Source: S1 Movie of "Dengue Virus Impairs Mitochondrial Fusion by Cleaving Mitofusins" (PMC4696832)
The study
The authors infect human A549 lung carcinoma cells with dengue virus (DENV) and examine mitochondrial dynamics, the proteins that regulate them, and their links to antiviral signalling and cell death.

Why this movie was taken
It is a live-cell record of mitochondria in mock-infected cells and in cells infected with DENV serotype 2 for 24 h, made to look at mitochondrial movement. Cells were stained with MitoTracker for 30 min; the signal is shown in white on black and marks mitochondria. There is no marker for the virus, nuclei or cell outlines. Two fields play side by side: left is labelled "mock", right "DEN-2" (the labels are faint in the last frame and not visible in the first). Each is one randomly selected field. Live confocal images were taken every 0.255 s and are played at 30 frames per second. No clock or scale bar is seen in the first and last frames. The file has repeated frames and the total real time is not stated for the movie, so frame number should not be converted directly to time.

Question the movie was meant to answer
How do mitochondria move in mock-infected and DENV-infected cells, and is their movement similar or different?

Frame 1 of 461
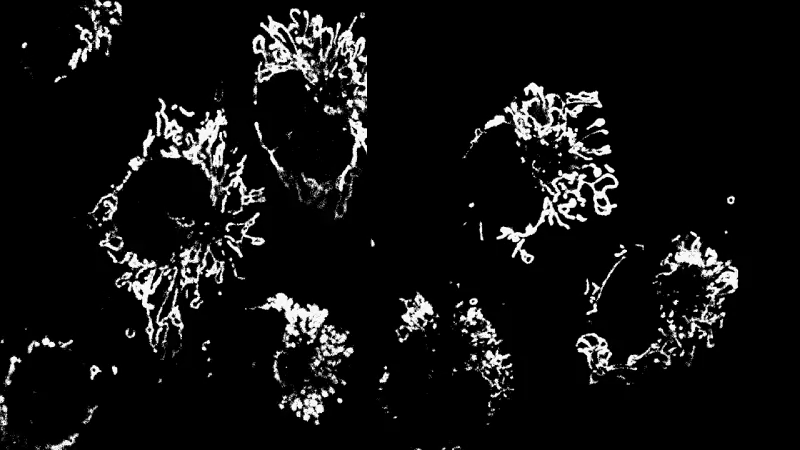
These A549 lung carcinoma cells keep their mitochondria as a changing population of tubules, rings and short pieces. Work in other cells shows that mitofusins and OPA1 fuse these organelles, DRP1 cuts them, and kinesin and dynein carry them along microtubules, which distributes ATP production and lets damaged parts be isolated. Mitochondria also matter to infection, because the antiviral adaptor MAVS sits on their outer membrane and DENV replicates on nearby ER-derived membranes. The movie asks whether 24 h of DENV-2 infection changes how mitochondria move, and sampling every 0.255 s suits short shifts and jitter better than slow remodelling.

At the start, MitoTracker labels mitochondria packed around unstained areas, probably nuclei, and often massed on one side. In a large mock cell, tubules fan outward from a sparse zone beside the nucleus, probably along microtubules radiating from the centrosome. Shape varies within both fields: one mock cell holds mostly round, separate mitochondria, while infected-field cells range from looped, branched tubules to short fragments. Shape alone therefore does not separate the conditions here. Without a viral marker, infection of any single cell is unconfirmed, and a single frame cannot yet show movement.

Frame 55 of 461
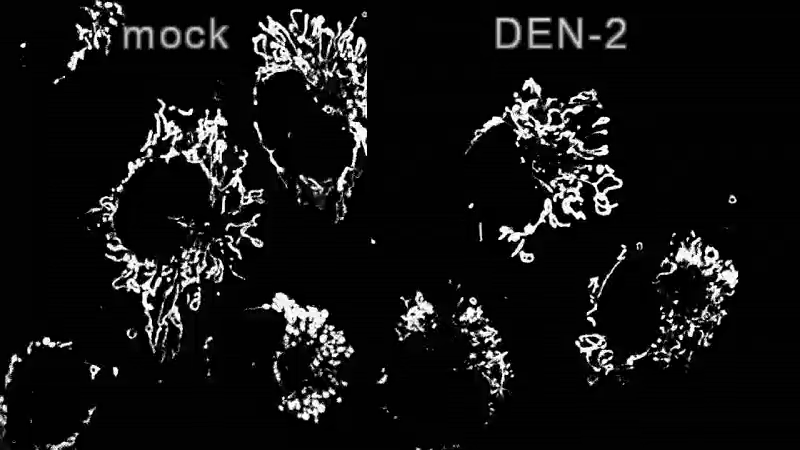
Over this interval, mitochondria in both fields mostly flex and jitter in place, and none makes a clear long run. In the mock field, the large cell keeps its radial tubules and its trailing bundle while individual tubules bend slightly, and the neighbouring cell keeps its round, separate mitochondria. In the DEN-2 field, short tubules below the large peripheral loops of the upper cell curl into more rounded shapes, while the loops themselves and the bulb-ended tubules around them hold their positions. A small forked mitochondrion in the right-hand cell draws into a compact cluster.

Such behaviour probably reflects tethering to microtubules and ER, with brief motor pulls and cytoplasmic fluctuations bending the free segments. Mitochondria in the DEN-2 field are therefore not immobilised, but no consistent difference from mock is evident yet. Apparent breaks or joins are not secure fission or fusion, since thin tubules can leave the confocal plane or fall below the high-contrast display.

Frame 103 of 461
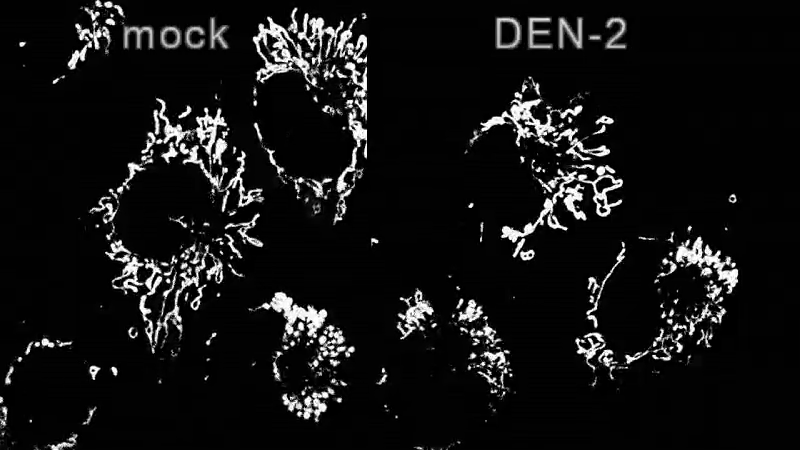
Mitochondria in both fields keep remodelling locally while their overall arrangement holds. In the mock field, the large cell's radial tubules flex, and the lower ends of its trailing bundle thin out and partly disappear. The round mitochondria next door shift slightly but stay separate.

In the DEN-2 field, the right-hand cell changes most. A thin tubule and the kinked piece below it, beside the presumed nucleus, come to look like one longer strand, while a fine tubule appears along the nuclear rim. Fusion or motor-driven stretching along a microtubule could explain this, but so could a tubule moving into the focal plane. In the upper cell, the large loops persist while outer tubules near the top fade, probably by leaving that plane. A small ring at its lower edge becomes more clearly two-lobed, perhaps by twisting.

Mitochondria in the infected field thus still bend and perhaps extend, with no clear loss of movement relative to mock.

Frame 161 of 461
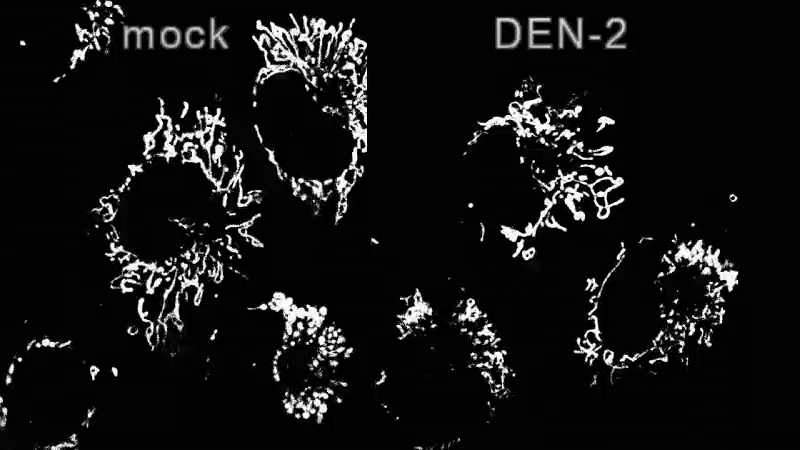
Mitochondria in both conditions keep bending and meeting neighbours over short distances, while each cell's overall layout holds. In the large mock cell, the trailing bundle loosens at one edge: a thick hooked tubule draws its free end away from the mitochondria above it, and a short strand beside it loses its visible link to the rest, but the long tubules persist. Recoil after a motor lets go or fission could do this, though a thin bridge tilting out of the plane would look the same. The neighbouring cell's round mitochondria still do not join into a network.

In the upper DEN-2 cell, a bulb-ended tubule swings its tip onto a neighbouring looped mitochondrion by about frame 112 and stays with it, so that the pair looks like one hook. This could be fusion or only close contact; in other cells, contiguous mitochondria can pass pH changes to each other without exchanging matrix proteins [PMC3981180]. The large peripheral loops narrow and cross over themselves but keep closed outlines. In the right-hand cell, a hooked tubule reaches the looped cluster as the cluster spreads into a star-like group. A kinked piece again lies beside the long strand, which weakens the earlier suggestion of fusion.

Local remodelling thus continues in both fields, with no obvious difference in mobility.

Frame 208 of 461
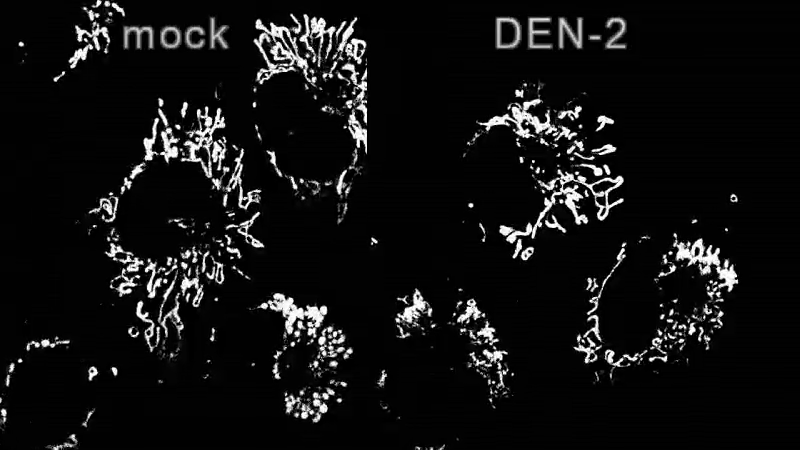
Mitochondria in both conditions keep moving at about their earlier pace, mainly by bending in place. In the large mock cell, two tubules above the presumed nucleus that shared a junction come apart, and a small piece at the outer end of one is left separated by a faint gap. Fission could do this, but so could a thin neck leaving the focal plane. The branched tubules at the right edge keep their forked outline, and those at the opposite edge of the presumed nucleus draw into a clearer small loop. Long tubules still run through the trailing bundle, and the round mitochondria next door remain separate.

In the upper DEN-2 cell, the peripheral loops stay closed. A tiny ring at their outer corner opens into the larger loop beside it, and the thin inner wall of the middle loop dims. The hook-like pair formed earlier stays together. The right-hand cell keeps its long perinuclear strand while its star-like group tightens again, suggesting reversible bending around anchored points.

Along the base of the upper mock cell, MitoTracker signal falls to about a third, while most other cells change little; this fits a local shift out of the focal plane better than dye fading or mitochondrial loss. Mobility still looks similar.

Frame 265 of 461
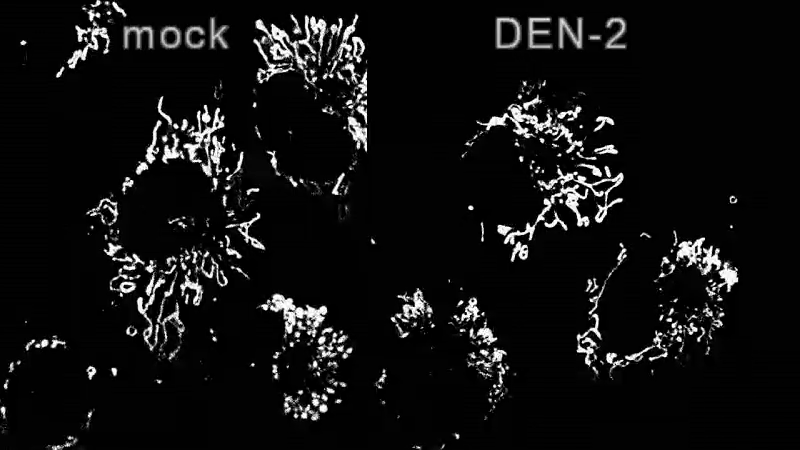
Mitochondria in the large mock cell regain and change contacts here, with single tubules shifting while their neighbours stay put. Above the presumed nucleus, the wavy strand regains a bright link to the small piece at its outer end by about frame 215 and then stays continuous. End-to-end fusion could do this, but faint signal had bridged the gap, so a thin neck returning to the focal plane is as likely. In the trailing bundle, the hooked tubule that stood apart unbends and settles against the longer strands, so its separation was reversible; the small ring beside it barely moves. A curled group above the forked tubules loses most of its signal by about frame 235 while the fork stays bright, which suggests local movement out of the focal plane more than general dye loss.

In the upper DEN-2 cell, one of the linked peripheral loops opens: the thin inner wall of the middle loop disappears between about frames 222 and 250, leaving a short stub and a curled free end, while the loop below stays closed. Fission of a thin tubule could cause this, as could its loss from the focal plane. The right-hand cell keeps its perinuclear strand while the adjacent cluster becomes more compact. Both fields thus still show local bending and repositioning, and neither shows a long run.

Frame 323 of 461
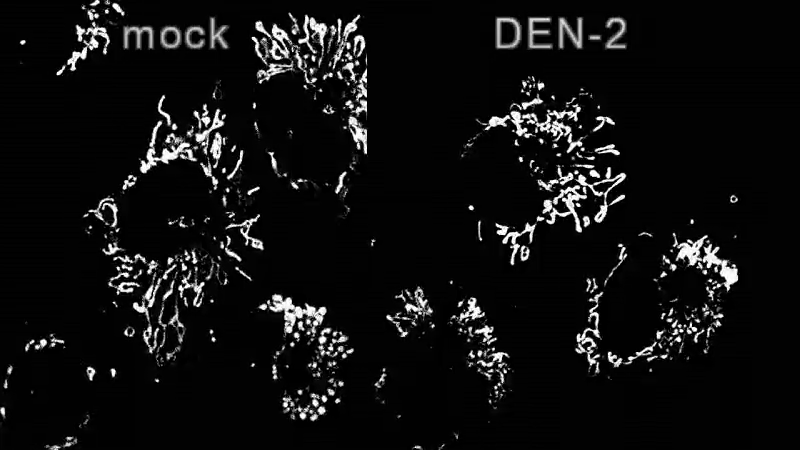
Mitochondria in both fields keep reshaping around fixed positions, and none makes a long run. In the large mock cell, the group between the presumed nucleus and the wavy strand draws together early into a thicker, more continuous band, and a narrow elongated loop becomes clearer beside it. Crowding, fusion or a shift in depth could each explain the band. Near the trailing bundle, a hairpin tubule stays bright for most of the interval, then fades to a faint outline while its neighbours persist; that local loss fits tilting out of the focal plane better than dye fading. The fork keeps its branches, and the round mitochondria next door stay separate.

In the upper DEN-2 cell, a side tubule loses its bright link to the junction of the peripheral loops, while the loop below remains closed. Short mitochondria at the top edge become slightly clearer, but signal there is only about 30% of its starting level and the long tubules seen at first have not returned. Focus may therefore explain only part of that loss. In the right-hand cell, the perinuclear strand develops a gap above the kinked pieces, while the dense cluster holds. Local motion thus remains similar by eye, without evidence of arrest after infection.

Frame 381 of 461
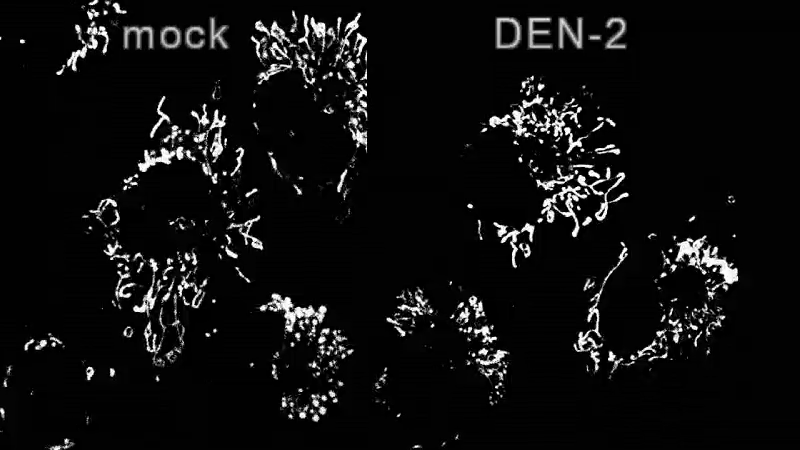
Mitochondria in both conditions continue to bend locally, and contacts now change in both fields. In the large mock cell, a straight tubule loses its foothold on the perinuclear band by about frame 330, swings its upper end against the wavy strand and looks joined to it from about frame 370, so that the two form a hook. Fusion or close contact could do this. The band along the presumed nucleus becomes a row of rounded pieces late in the interval, which makes crowding likelier than lasting fusion; fission, swelling or tilting could each produce the beads. Nearby tubules and the fork keep their shapes, so this is not cell-wide fragmentation. The hairpin tubule beside the trailing bundle fades from view early, probably out of focus.

In the upper DEN-2 cell, the hook-like pair comes apart: its outer arm separates by about frame 348, and the remaining arms are parting by the end. Fission, release of a contact or a junction leaving the focal plane could each explain this. The small ring at the cell's lower edge narrows. In the right-hand cell, the perinuclear strand regains its link to the kinked pieces below it, so its longer reach more likely reflects a segment returning to focus or reconnecting than new growth. The hooked tubule beneath deepens into an arch over the looped cluster. Mobility still looks comparable between fields.

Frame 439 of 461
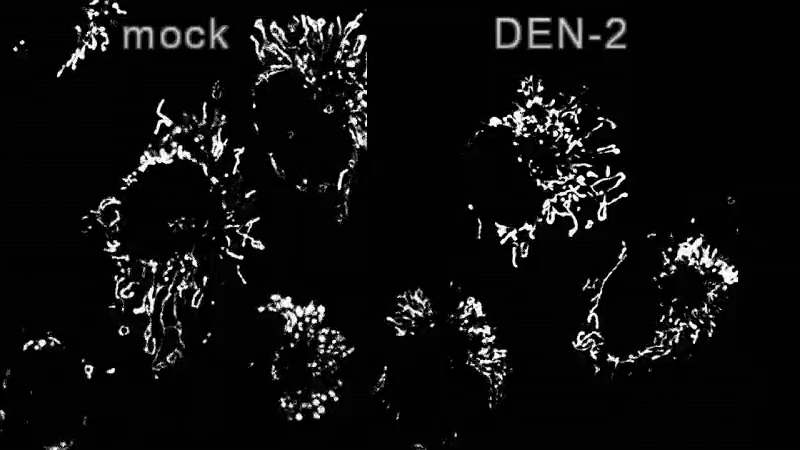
Mitochondria in both conditions keep up their earlier pace of flexing around largely fixed positions, and the clearest movement is in the right-hand DEN-2 cell. There, one limb of the arch above the looped cluster lengthens to touch the cluster by about frame 405, then pulls back by about frame 423, while the other limb also draws clear. A brief motor pull followed by elastic recoil would give such a reversible reach. The perinuclear strand above keeps its extended reach, though fusion remains unproven. In the upper cell, the thin strut between the upper peripheral loop and the loop below loses contact with the upper one at about frame 430, while the side tubule's link to the lower junction brightens again. Fission or a shift in depth could explain the break.

In the large mock cell, the fork, the joined strands and the small ring beside the trailing bundle barely change. The rounded pieces along the presumed nucleus persist without spreading, so the beading stays local. A short rod below the fork lengthens by about a quarter, and long tubules within the bundle become clearer; motor pull or a small tilt into the focal plane could explain both. Along the base of the upper mock cell a few mitochondria reappear only faintly, to about a fifth of their earlier peak, so focus alone may not explain their loss. By eye, mitochondria in the DEN-2 field remain about as mobile as those in mock.

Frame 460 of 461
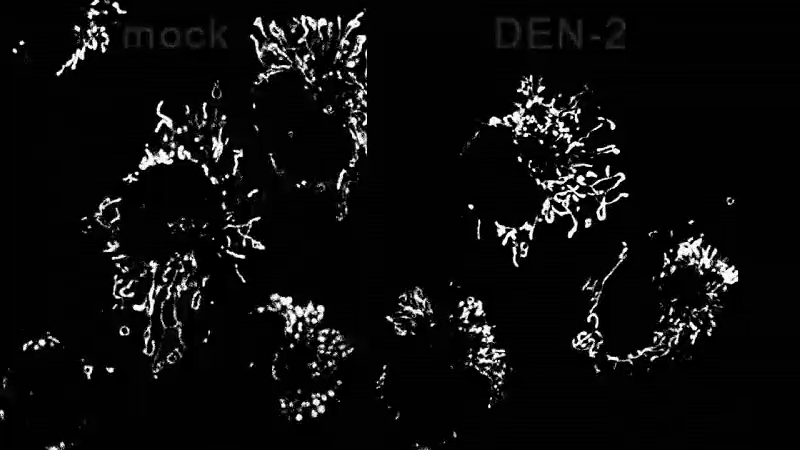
Mitochondria in both conditions finish as they have behaved throughout, bending and curling locally within a stable layout. In the large mock cell, the fork, the rod below it, the hooked strand and the rounded perinuclear pieces hold their positions. In the right-hand DEN-2 cell, the looped cluster gradually coils into a tighter knot as one limb curls into a ring-like turn, while the perinuclear strand stays extended and the small hooked tubule beneath it remains clear of the cluster. In the upper cell, the strut stays parted from the upper peripheral loop with only faint signal between them, and the small lower ring keeps its two lobes. The parting is therefore not a momentary flicker, though a thin connection below the display limit cannot be excluded.

By eye, then, mitochondria in the DEN-2 field still move much like those in mock, without arrest. Small, separate mitochondria that can be followed wander equally in the two fields, with a median maximum displacement of about 3% of the large mock cell's presumed nuclear width. One field per condition still cannot exclude a modest difference. Similar movement also says little about fusion, which depends on mitofusins and OPA1 and could change even where transport is intact.

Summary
A549 mitochondria are shaped by fusion (mitofusins, OPA1) and DRP1-driven fission, and motors move them along microtubules, as known from other cells. Here, mitochondria in both conditions mostly bent, curled and shifted within a stable cell layout, and no long-range run was evident. Times are frame numbers. If each of the roughly 395 non-repeated frames is one 0.255 s image, the record spans only about 100 s.

In the large mock cell, radial tubules flexed from frame 1. A hooked tubule in the trailing bundle drew away by 161 and settled back by 265. A wavy strand regained the piece at its outer end by about 215, and a second tubule met it at about 370 and stayed. Rounded pieces lined the presumed nucleus by 381 and remained at 460. A neighbouring mock cell kept mostly round mitochondria throughout.

In the upper DEN-2 cell, two mitochondria joined into a hook at about 112 and came apart again from about 348. The middle peripheral loop opened between about 222 and 250 while the loop below stayed closed. In the right-hand cell, the perinuclear strand lost and regained its link to pieces below it, and an arch reached to the looped cluster and withdrew (405 to 423). Motor pulling, tethering, fusion or fission could contribute, but movement through the focal plane remains an alternative throughout.

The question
Mitochondria in the mock and DEN-2 fields move similarly: both show local bending, curling, contact and parting around largely fixed positions. Intervals 103-161 and 323-381 show this best. Small, separate mitochondria that could be followed had the same median maximum displacement in both fields, about 3% of the large mock cell's presumed nuclear width, and each DEN-2 cell's local motion fell within the range of the mock cells. Mitochondria in the infected field are therefore not arrested.

The movie answers the question only partly. It has one field and a few cells per condition, and no marker confirming which cells are infected. Fast jumps and crowded tubules could not be followed. Signal above the display limit fell by about 45-50% in the three main mock cells but about 30% in the DEN-2 cells, through fading, focus or both, which hides tubules unequally. A modest difference in speed could be missed, and fusion rates were not measured. Movement and fusion can differ: in the study's companion movie, induced MFN1 gathers mitochondria into compact masses in the mock cell, while those of the DENV-infected cell stay looped and tubular.

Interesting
1. Mitochondria in one mock cell stay mostly round from 1 to 460, beside cells with tubules. This could reflect stress, cell-cycle stage or low fusion. The difference is clear, its cause unknown. Membrane-potential dye, a cell-cycle reporter and matrix-targeted photoactivatable GFP would test these.

2. Mitochondria along the large mock cell's presumed nucleus become beaded by 381 and stay so at 460, while the fork nearby keeps its shape. Local fission, swelling or light damage is possible. I am fairly sure of the beading, but tilting out of focus could mimic it. Z-stacks, lower light doses and labelled DRP1 would separate these.

3. Mitochondria appear to join in both fields: a DEN-2 pair at about 112, which parts from about 348, and a mock pair at about 370, which stays joined to 460. The contacts are clear; fusion is unproven, since contiguous mitochondria can pass pH changes without exchanging matrix proteins [PMC3981180]. Matrix photoactivatable GFP in many mock and DENV-reporter cells, imaged in three dimensions, would show whether contents mix and whether infection changes how long joins last.

